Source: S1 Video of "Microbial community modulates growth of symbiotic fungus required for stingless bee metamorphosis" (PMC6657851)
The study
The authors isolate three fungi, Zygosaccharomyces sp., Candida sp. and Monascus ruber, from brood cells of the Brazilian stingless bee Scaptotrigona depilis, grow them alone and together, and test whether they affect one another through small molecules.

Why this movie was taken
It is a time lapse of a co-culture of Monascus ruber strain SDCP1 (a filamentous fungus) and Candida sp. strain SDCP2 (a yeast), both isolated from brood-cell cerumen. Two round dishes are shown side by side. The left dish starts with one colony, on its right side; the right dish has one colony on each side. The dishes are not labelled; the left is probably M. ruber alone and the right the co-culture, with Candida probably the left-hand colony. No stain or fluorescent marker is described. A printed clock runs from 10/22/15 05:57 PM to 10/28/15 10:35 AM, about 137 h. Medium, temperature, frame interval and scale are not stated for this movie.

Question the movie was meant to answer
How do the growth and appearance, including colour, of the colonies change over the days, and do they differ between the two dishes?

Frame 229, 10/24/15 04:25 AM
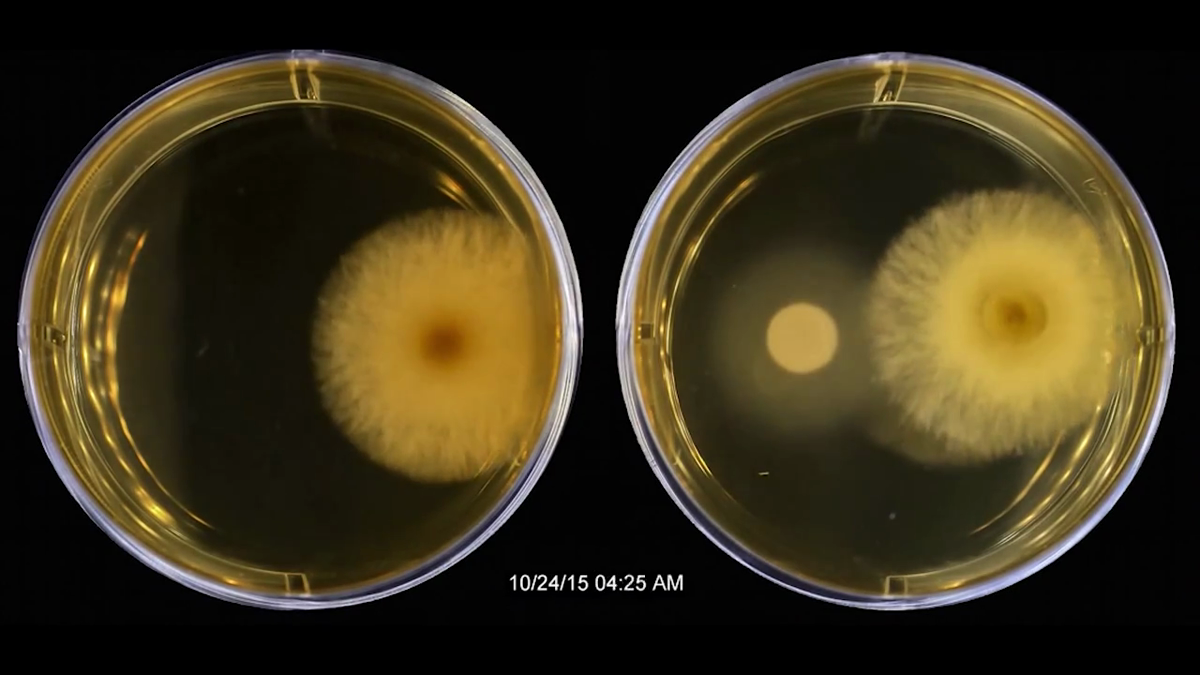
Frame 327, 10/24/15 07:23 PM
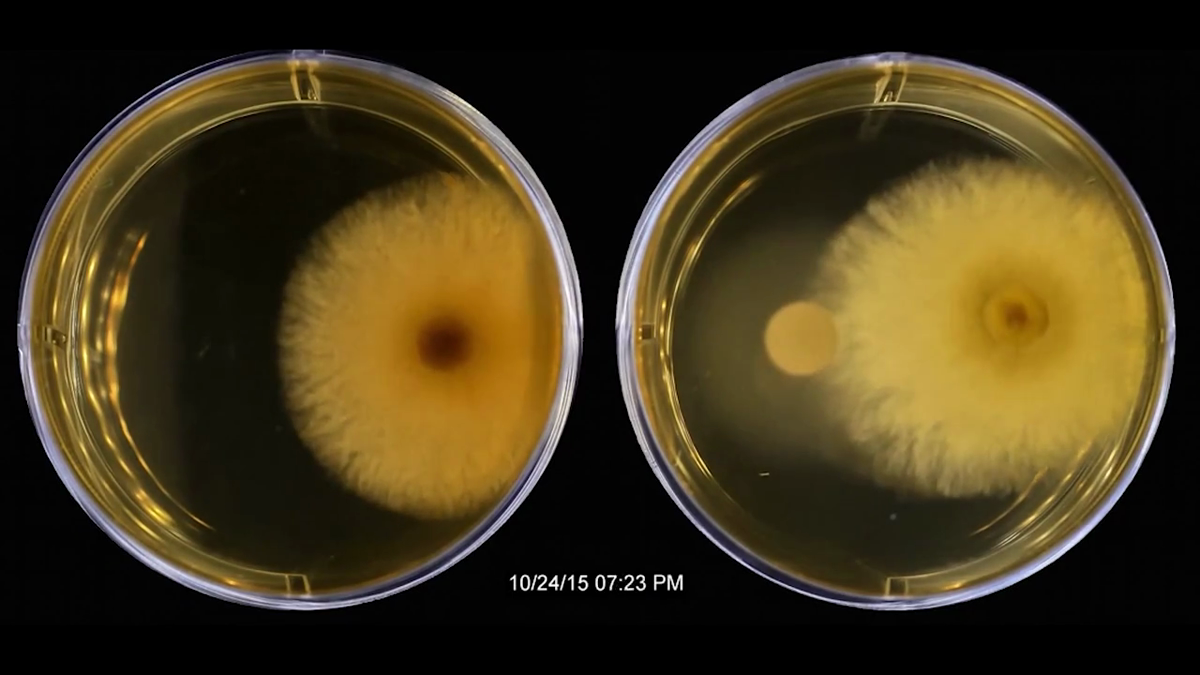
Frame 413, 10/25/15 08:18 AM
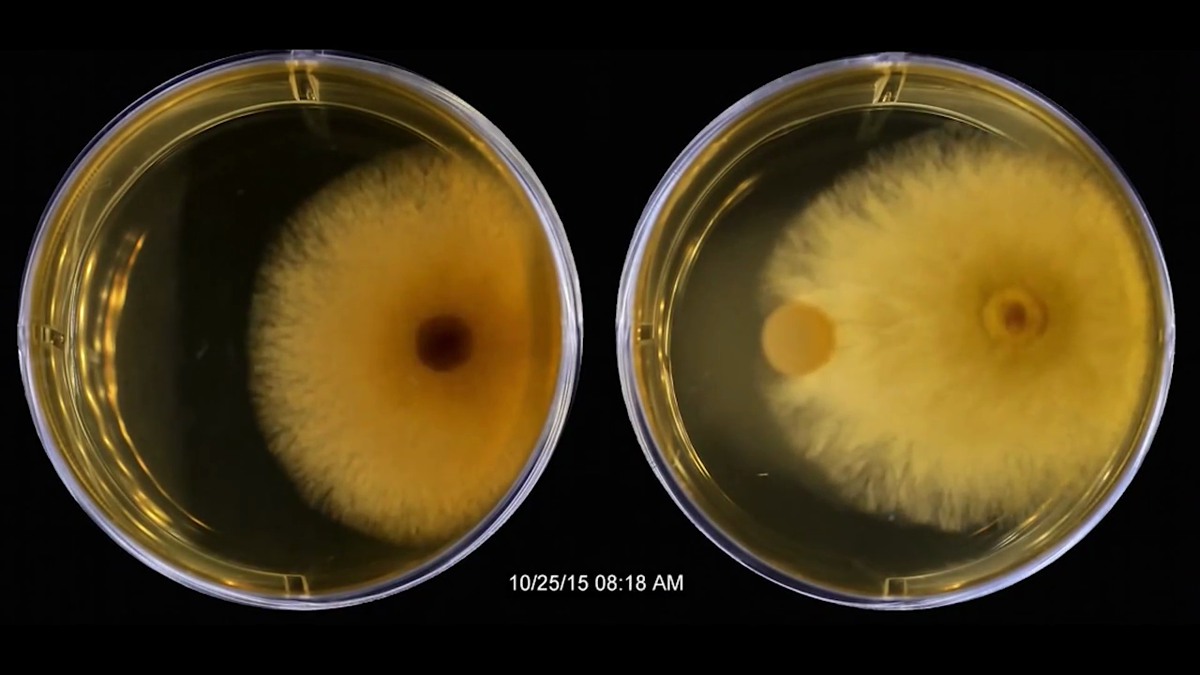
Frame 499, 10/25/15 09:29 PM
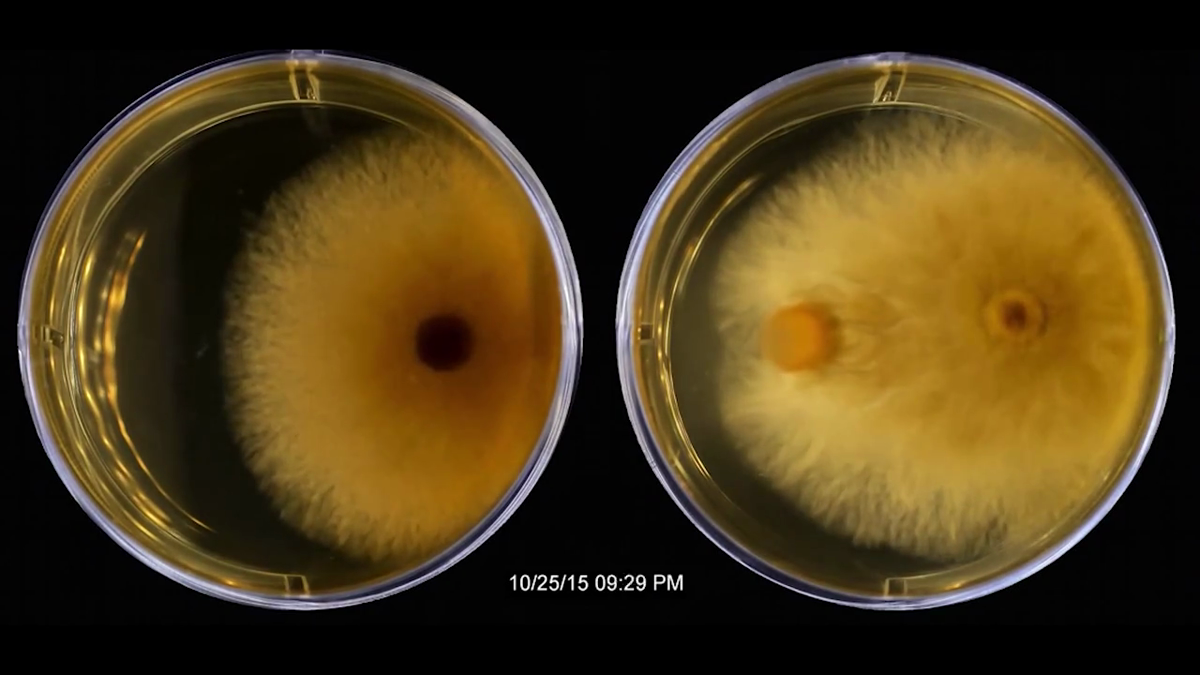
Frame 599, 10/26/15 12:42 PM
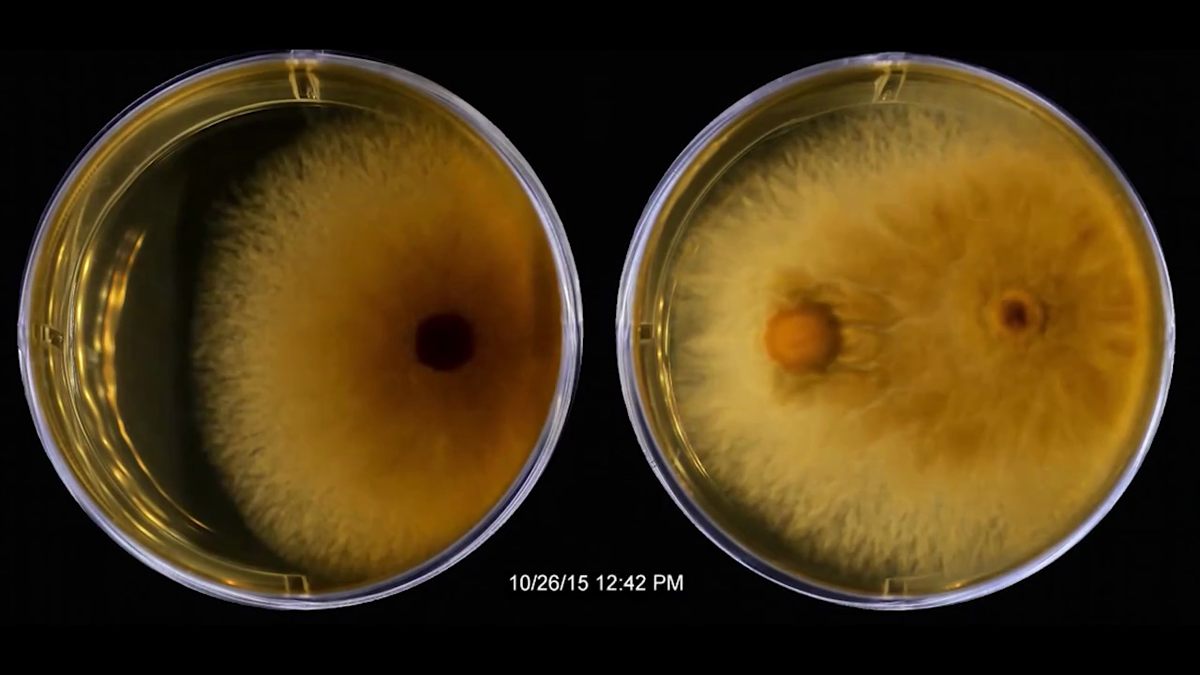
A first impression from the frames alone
Mycelium advances preferentially toward, around and beyond the yeast. Frames: both M. ruber colonies start similar and stay near-round at first. The paired colony then becomes egg-shaped toward the yeast, runs past it on both sides and closes behind it by about frame 541, while the solitary front stays well short of the far wall. The bulge develops after the yeast halo has reached the margin. Established: hyphal tip extension responds to nutrients, pH and volatiles. Inference: something within the yeast halo speeds extension or directs it; sparse filaments from the yeast that make the front look advanced remain possible. A fast-spreading competitor with no deadlock line or clearing zone is the opposite of the inhibition often expected between neighbours.

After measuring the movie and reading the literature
Mould spreads faster on its yeast-facing side
In the one dish filmed, a mould spread about 30 to 45% faster toward a neighbouring yeast than a lone mould did in a second dish, while its side flanks kept about the lone mould's pace; why is untested.

What cannot be tested comes first. The movie holds one paired dish and one solitary dish, and the paper has no other movie. So the bulge is seen in 1 of 1 paired dishes and 0 of 1 solitary dishes, and its cause is untested.

What is seen is clear. Two mould colonies, probably Monascus ruber, keep pace for 18 hours: 91 px alone, within 2 px in the clean directions of the paired dish. From about 24–30 hours the paired colony bulges toward the yeast. At 55 hours its gain over the lone colony is about nil at 105°, 8 px at 120°, 22 at 140° and 32 at 150°, on a radius of 178 px. The lone colony slows with age, while the yeast-facing side holds about 3.3 px per hour, 1.3–1.45 times faster. A front finder without a threshold agrees. On the lower side, where a reflection had hidden the edge, a stricter threshold shows a matching bulge. The result survives moving the assumed centre by 6 px. The mould then passes the yeast and closes behind it by about frames 515–541.

Some measurements go against a tidy story. At strict thresholds a side flank is also about 10 px ahead, probably partly because the paired mould is brighter. The back of the colony meets the wall, so I cannot say the effect is confined to the yeast side. My test for turning hyphae failed on its control. The effect starts outside the visible halo, so halo contact is not the trigger.

A substance diffusing from the yeast is the best fit, not a finding. This yeast acidifies broth. Acetic acid, but not hydrochloric acid, widened another M. ruber strain by 41%, while a third strain was stunted by it. A sloping agar layer, a volatile or hyphal turning remain possible.

The paper uses the movie for pigment only. I read its whole text; Fig 2 and S5 Fig show covered wells, and Fig 3 draws only inhibition of Candida by the mould. The nearest known result is a yeast, Candida krusei, sending mycelia toward other yeasts on agar. What is left as new is a measured, graded speed-up of a mould front facing the yeast it is reported to kill. It is a new case of a known kind, and it needs replicates, conditioned and pH-matched agar, and split plates.

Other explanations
1. Dish or agar difference, such as a tilted layer: about 17%. For: one dish each, and right agar looks paler. Against: equal growth for 18 h. Frame 1 agar brightness shows no clear slope but does not measure depth.
2. Volatile from the yeast: about 12%. For: ethanol and isoamyl alcohol are made by this yeast; the side flank is slightly ahead at high thresholds. Against: the gain is steeply graded within one air space. The back side was unmeasurable.
3. Hyphae turning toward the yeast as the main cause: about 11%. My fibre test failed: the solitary control scattered −33° to +20°, and the paired colony showed no consistent inward turn, if anything outward. A. nidulans paper says growth and turning are hard to separate even under the microscope.
4. Yeast filaments forming the front: about 4%. For: Candida krusei does send mycelia toward other yeasts on agar. Against: stills of this Candida alone are smooth and compact, and the fringe joins the mould.
5. Halo, reflection or threshold error: about 1% for the bulge. Low thresholds do fail at 165–255°, but the threshold-free upper front and the high-threshold lower front agree.

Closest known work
- Nearest: PMC5346196 (opened passages). Same: a fungus on agar grows preferentially toward a neighbouring yeast, with a secreted signal suggested because heat-killed cells do not work. Differs: the responder is a yeast, Candida krusei, forming mycelia; no established mould, no speed.
- PMC11767103 (opened passages): acetic acid, not HCl, widened M. ruber colonies 41%, with more pigment. No yeast or gradient.
- PMC7023389 (opened passages): acetic acid shrank M. ruber M7 colonies; counter-evidence.
- PMC11288418 (opened passages): A. nidulans hyphae turn in response to carbon, nitrogen and pH. Single hyphae, no partner.
- PMC6657851 (source, opened): same pair; pigment and yeast killing only.
- PMC8221429 (opened passages): Monascus with A. niger; no directed extension in the passages read.
- PMC10450959 (opened passages): restates the 2019 result.
- PMC11277982 (search only): Monascus with Saccharomyces for monacolin K.
Left as new: a measured, graded speed-up of an M. ruber front facing Candida, in one dish.

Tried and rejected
Low-threshold fronts at 165–255° in the paired dish: jump onto halo, reflection or rim; replaced by threshold 130. Texture front: usable only at 120° and 135° (frame 361, solitary/paired 188/198 and 190/208), caught specks or rim elsewhere. Fibre direction: control too scattered. Agar brightness as a tilt check: uninformative. "Bulge waits for visible halo contact": rejected. My first wording, that the flank turned away grows exactly like a lone colony: withdrawn, because only side flanks could be measured and high thresholds put one about 10 px ahead. Ten searches found no paper on a Monascus front facing yeast; they match titles and abstracts only.

